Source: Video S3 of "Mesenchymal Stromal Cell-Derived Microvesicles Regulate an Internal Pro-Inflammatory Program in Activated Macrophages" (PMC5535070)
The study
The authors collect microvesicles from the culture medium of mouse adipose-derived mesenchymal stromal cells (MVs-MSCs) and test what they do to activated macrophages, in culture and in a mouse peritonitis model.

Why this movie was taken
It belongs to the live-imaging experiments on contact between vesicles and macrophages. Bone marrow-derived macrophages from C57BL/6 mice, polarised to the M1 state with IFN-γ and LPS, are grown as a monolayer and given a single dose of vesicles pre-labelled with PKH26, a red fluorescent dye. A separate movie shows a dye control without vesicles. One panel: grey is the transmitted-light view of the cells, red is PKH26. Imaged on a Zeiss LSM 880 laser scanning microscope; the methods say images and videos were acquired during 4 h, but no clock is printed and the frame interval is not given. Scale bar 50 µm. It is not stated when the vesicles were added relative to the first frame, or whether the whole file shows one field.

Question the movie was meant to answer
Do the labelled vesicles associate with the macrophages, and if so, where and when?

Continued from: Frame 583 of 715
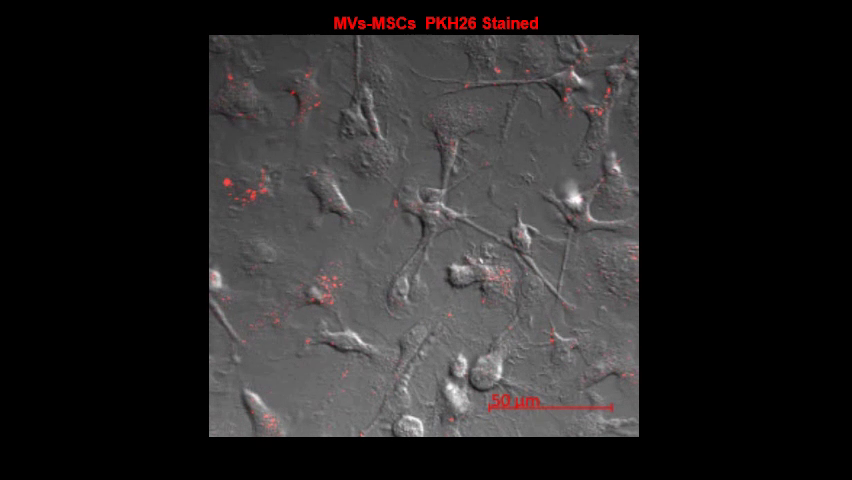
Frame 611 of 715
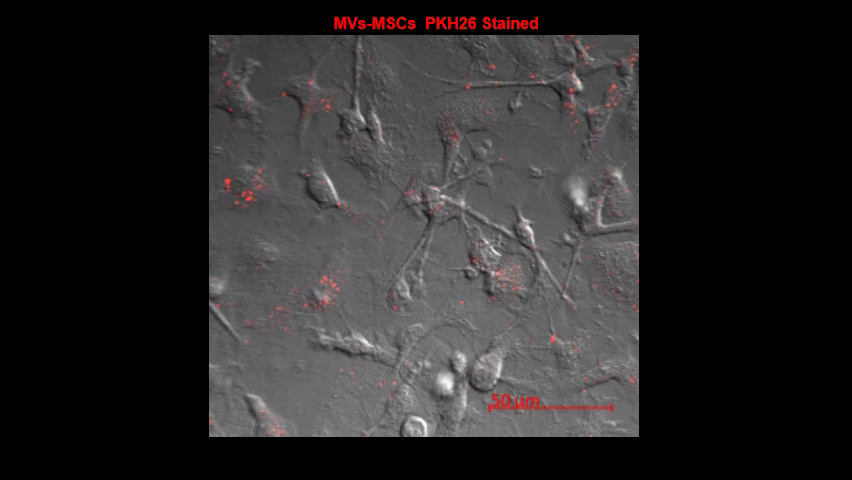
The vacuolated macrophage is respreading and its vesicle label has come back into view. Its smooth, rounded end shrinks while a ruffled front pushes upward, and by frame 611 a thin process reaches the junction above. PKH26 puncta reappear on its body from about frame 602. This weakens true loss as the reason for its earlier fading and favours label that was out of focus or shifted beneath the cell. Transfer from the granular macrophage or fresh pickup is still possible, though no puncta are seen crossing, and that neighbour keeps its dense patch.

At upper left, a compact labelled macrophage spreads into an angular sheet, leaving bright puncta at two corners and others grouped along one side. An elongated cell left of the central junction gains a lasting punctum at its tail from about frame 588, and the smooth cell keeps the few puncta in its lower skirt, so new contacts still form late. The punctum below the central pair drifts about 7 µm farther, still with no visible carrier.

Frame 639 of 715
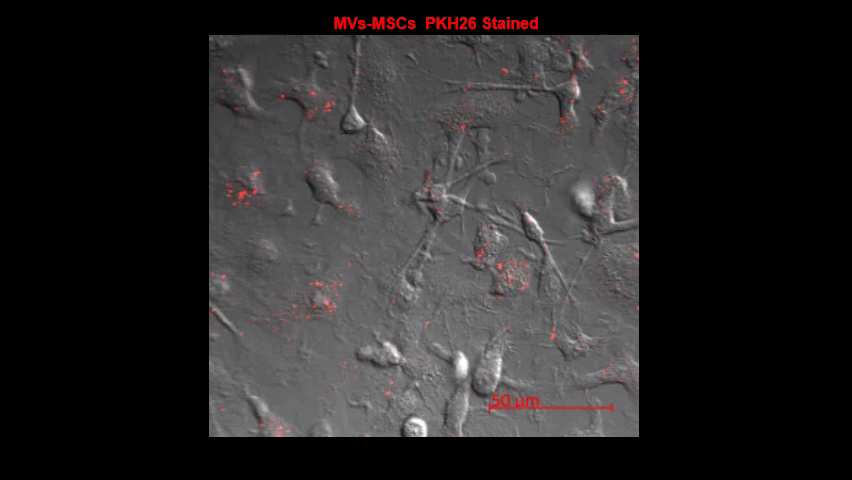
A macrophage low in the field captures the drifting punctum. As this cell's thin, arched margin folds back between about frames 613 and 623, the PKH26 punctum is swept roughly 17 µm with it and comes to rest at the cell's tip, where it stays. After its long wandering over open substrate, this is a direct view of a retracting margin collecting label, though not of its entry.

The central macrophages separate while each keeps its own label. The vacuolated cell withdraws its thin process from the junction above and becomes a compact oval, with puncta grouping along its lower left side by frames 634–639. The granular cell's patch becomes coarser puncta spread over its body and brightens. That pattern fits endosomes, but flattening could bring surface label into focus just as well, and no puncta are seen crossing between the cells.

At far left, the large particle beside the labelled macrophage shrinks from about frame 623, while puncta crowd along that cell's lower side. The macrophage may be breaking up and collecting the particle, though dispersal or defocus is possible.

On the small flattened cell lower down, the bright cluster stays on its arm while the body spreads. The ruffled cell to its left retracts its long tail yet remains nearly unlabelled.

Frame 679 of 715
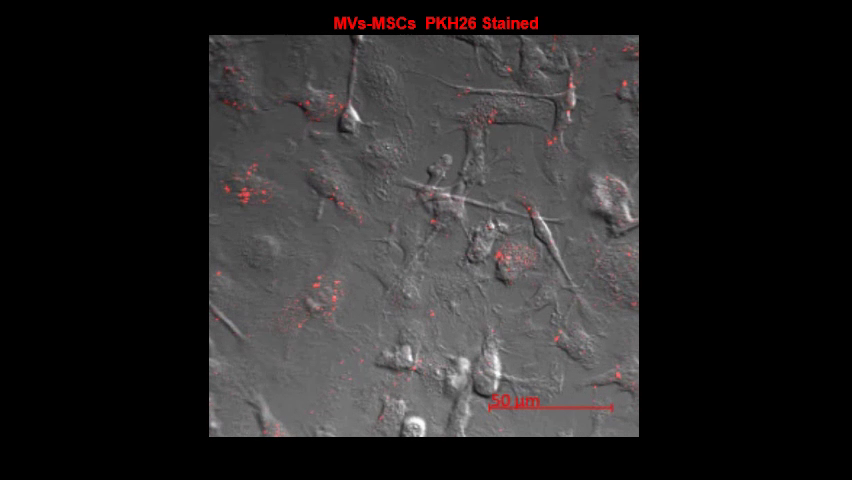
The macrophages keep redistributing retained vesicle label as they pull together and respread. The vacuolated cell of the central pair loosens, its PKH26 puncta scattering by about frame 666, then contracts with few visible at frame 679. Meanwhile, the granular neighbour's puncta become finer over its body and concentrate at the margin facing that cell. Endosome clustering or folding of labelled surface could explain this; transfer is possible, but the vacuolated cell's earlier fading reversed, so defocus remains likely. The punctum swept up by the cell below stays at that cell's tip, so the capture holds.

At far left, the heavily labelled macrophage spreads with puncta dispersed across it and no distinct large particle. This fits breakup and collection, without proving ingestion.

Farther right, a bright, out-of-focus body merges visually with a labelled macrophage by frames 666–672. Engulfment of a rounded cell or respreading of a raised lobe could look alike. At upper left, the angular macrophage draws in its outer corner and carries label to the foot of the long process.

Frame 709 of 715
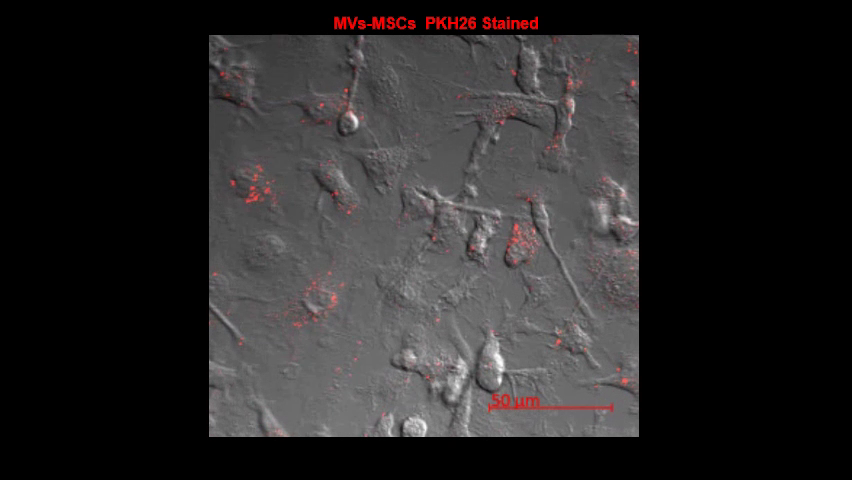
The heavily labelled granular macrophage of the central pair is pulling its vesicle cargo together as it contracts. Its broad granular part narrows from about frame 699, and the fine PKH26 puncta, earlier densest at the margin facing its neighbour, crowd over that part as coarser, brighter spots, while its smooth lobe stays sparsely labelled. Endosomes excluded from the lobe would fit; compressed surface label remains possible. This cell had almost no label at frame 53 and is now the most heavily labelled in the field, so it has accumulated label as well as rearranged it. The vacuolated neighbour draws up to the long process, and puncta reappear at its lower end by frames 694–699, again favouring defocus over loss.

Lower down, the small cell grows a tail while its bright cluster stays at the opposite margin: lasting association without clear transport inward.

Farther right, the bright raised body becomes distinct again, so it was probably a lifted lobe or overlapping cell, not something engulfed. Overall, cells concentrate the label within the first quarter of the recording, keep it through many shape changes and differ widely in how much they hold; internalisation is likely but unproven.

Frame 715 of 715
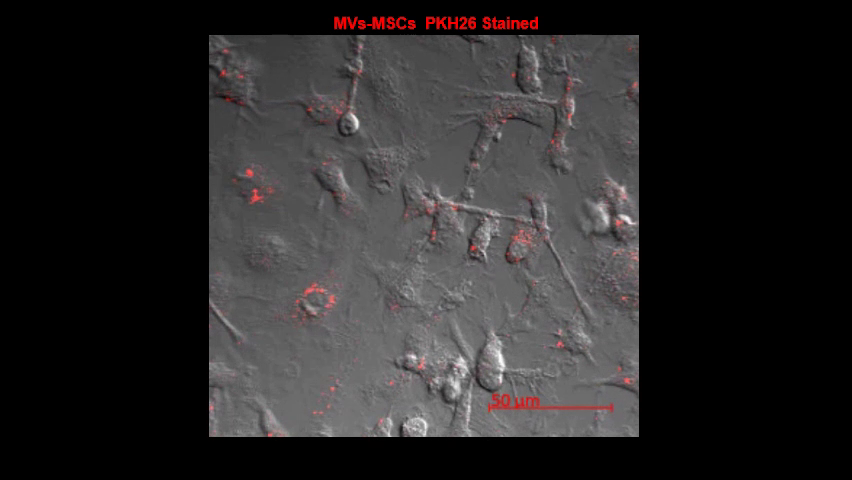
The labelled macrophages are drawing vesicle cargo into tighter groups, and one shows an arrangement resembling perinuclear endosomes. In the contracted cell low on the left, PKH26 puncta that already loosely surround a smooth round centre at frame 709 draw close to it by frame 715 as a partial ring; the centre is probably the nucleus. Endosomes carried inward along microtubules would look like this, although label on the surface of a contracting cell could too. At far left, the dispersed puncta merge into two dense clumps, so the earlier spread was reversible.

The heavily labelled granular macrophage of the central pair becomes more compact, its puncta still mostly outside the smooth lobe, while a thin process above reaches the long process by about frame 711. The vacuolated neighbour keeps a bright punctum at its lower end. On the small cell lower down, the cluster stays at the margin to the last frame.

The movie therefore supports early, lasting and uneven association, most cautiously called probable uptake in some cells; it cannot separate endosomal from surface label.

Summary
Inflammatory macrophages continually crawl, spread and retract, so they sweep a large area and can bind or engulf particles they meet. PKH26 reports where labelled vesicle membrane goes. None was visible through frame 11; puncta then appeared across the layer within a few frames, at first no commoner over cells than chance would give. Between about frames 119 and 225 the share lying over cells rose from a little over half to about four fifths, although the cells covered no more area, and it stayed high. Label summed over the field jumped between frames 303 and 307, probably a focus shift, then grew by about two thirds to frame 445 and more slowly afterwards. Macrophages broke connections, contracted and respread while keeping label. Some reeled it in: one cluster went from bare substrate (frame 75) along a strand to a cell body (about frame 391), a shortening arm brought a punctum about 14 µm inward (frames 409–437), and a retracting margin swept up a drifting one (frames 613–623). Transport inside the cell and surface label dragged by moving membrane both fit. If the file spans the stated 4 h, which is unconfirmed, each frame represents roughly 20 s.

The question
Largely yes for association. PKH26 label contacts macrophages as soon as it appears, is concentrated on them by frames 147–225, and moves with them to frame 715 through repeated shape changes. It lies on processes, margins and granular bodies, and its amount differs greatly between cells. Internalisation is probable, best supported by label drawn to cell bodies and by the partial ring at frame 715, but this single overlay cannot separate it from surface binding. In other work, PKH26-labelled particles made from stromal cell membranes are taken up by macrophages in a way that needs 37 °C and actin (PMC8005704). The separate dye control movie shows at most one brief spot at a time, which argues against free dye as the main source, although its display settings are unknown and PKH26 can form particles that cells take up like labelled vesicles (PMC12087298). Timing from vesicle addition is unknown.

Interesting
First, macrophages differ greatly in label. The granular cell goes from almost none at frame 53 to roughly 15% of all label in the field by frame 701, whereas the smooth cell that rounded and re-elongated has none until about frame 563, despite apparent contact with labelled neighbours, and then only a few puncta. The large cell at the right edge shows distinct puncta only after it flattens (by frame 515). Activation state, receptors or adhesion may set association; focus contributes. Fairly sure of the pattern; test with z-stacks, polarisation markers and single-cell tracking.

Second, label crowds over granular regions, is sparse in a smooth lobe (frame 709) and partly rings a probable nucleus, loosely by frame 689 and tightly at frame 715. This could mean endosomal sorting. Moderately sure of the pattern, less of the cause; test with LAMP1 and nuclear markers, surface-label quenching and nocodazole.

Third, slender processes and retracting margins harvest label from the substrate, and a cluster left behind by one cell is met by another's arm (frames 433–515), yet a small cell keeps a bright cluster at its margin from at least frame 285 to the end. Capture and inward movement may thus be separate steps. Moderately sure of the movements, tentative on mechanism; test with membrane-labelled cells, faster 3D imaging and actomyosin inhibitors.

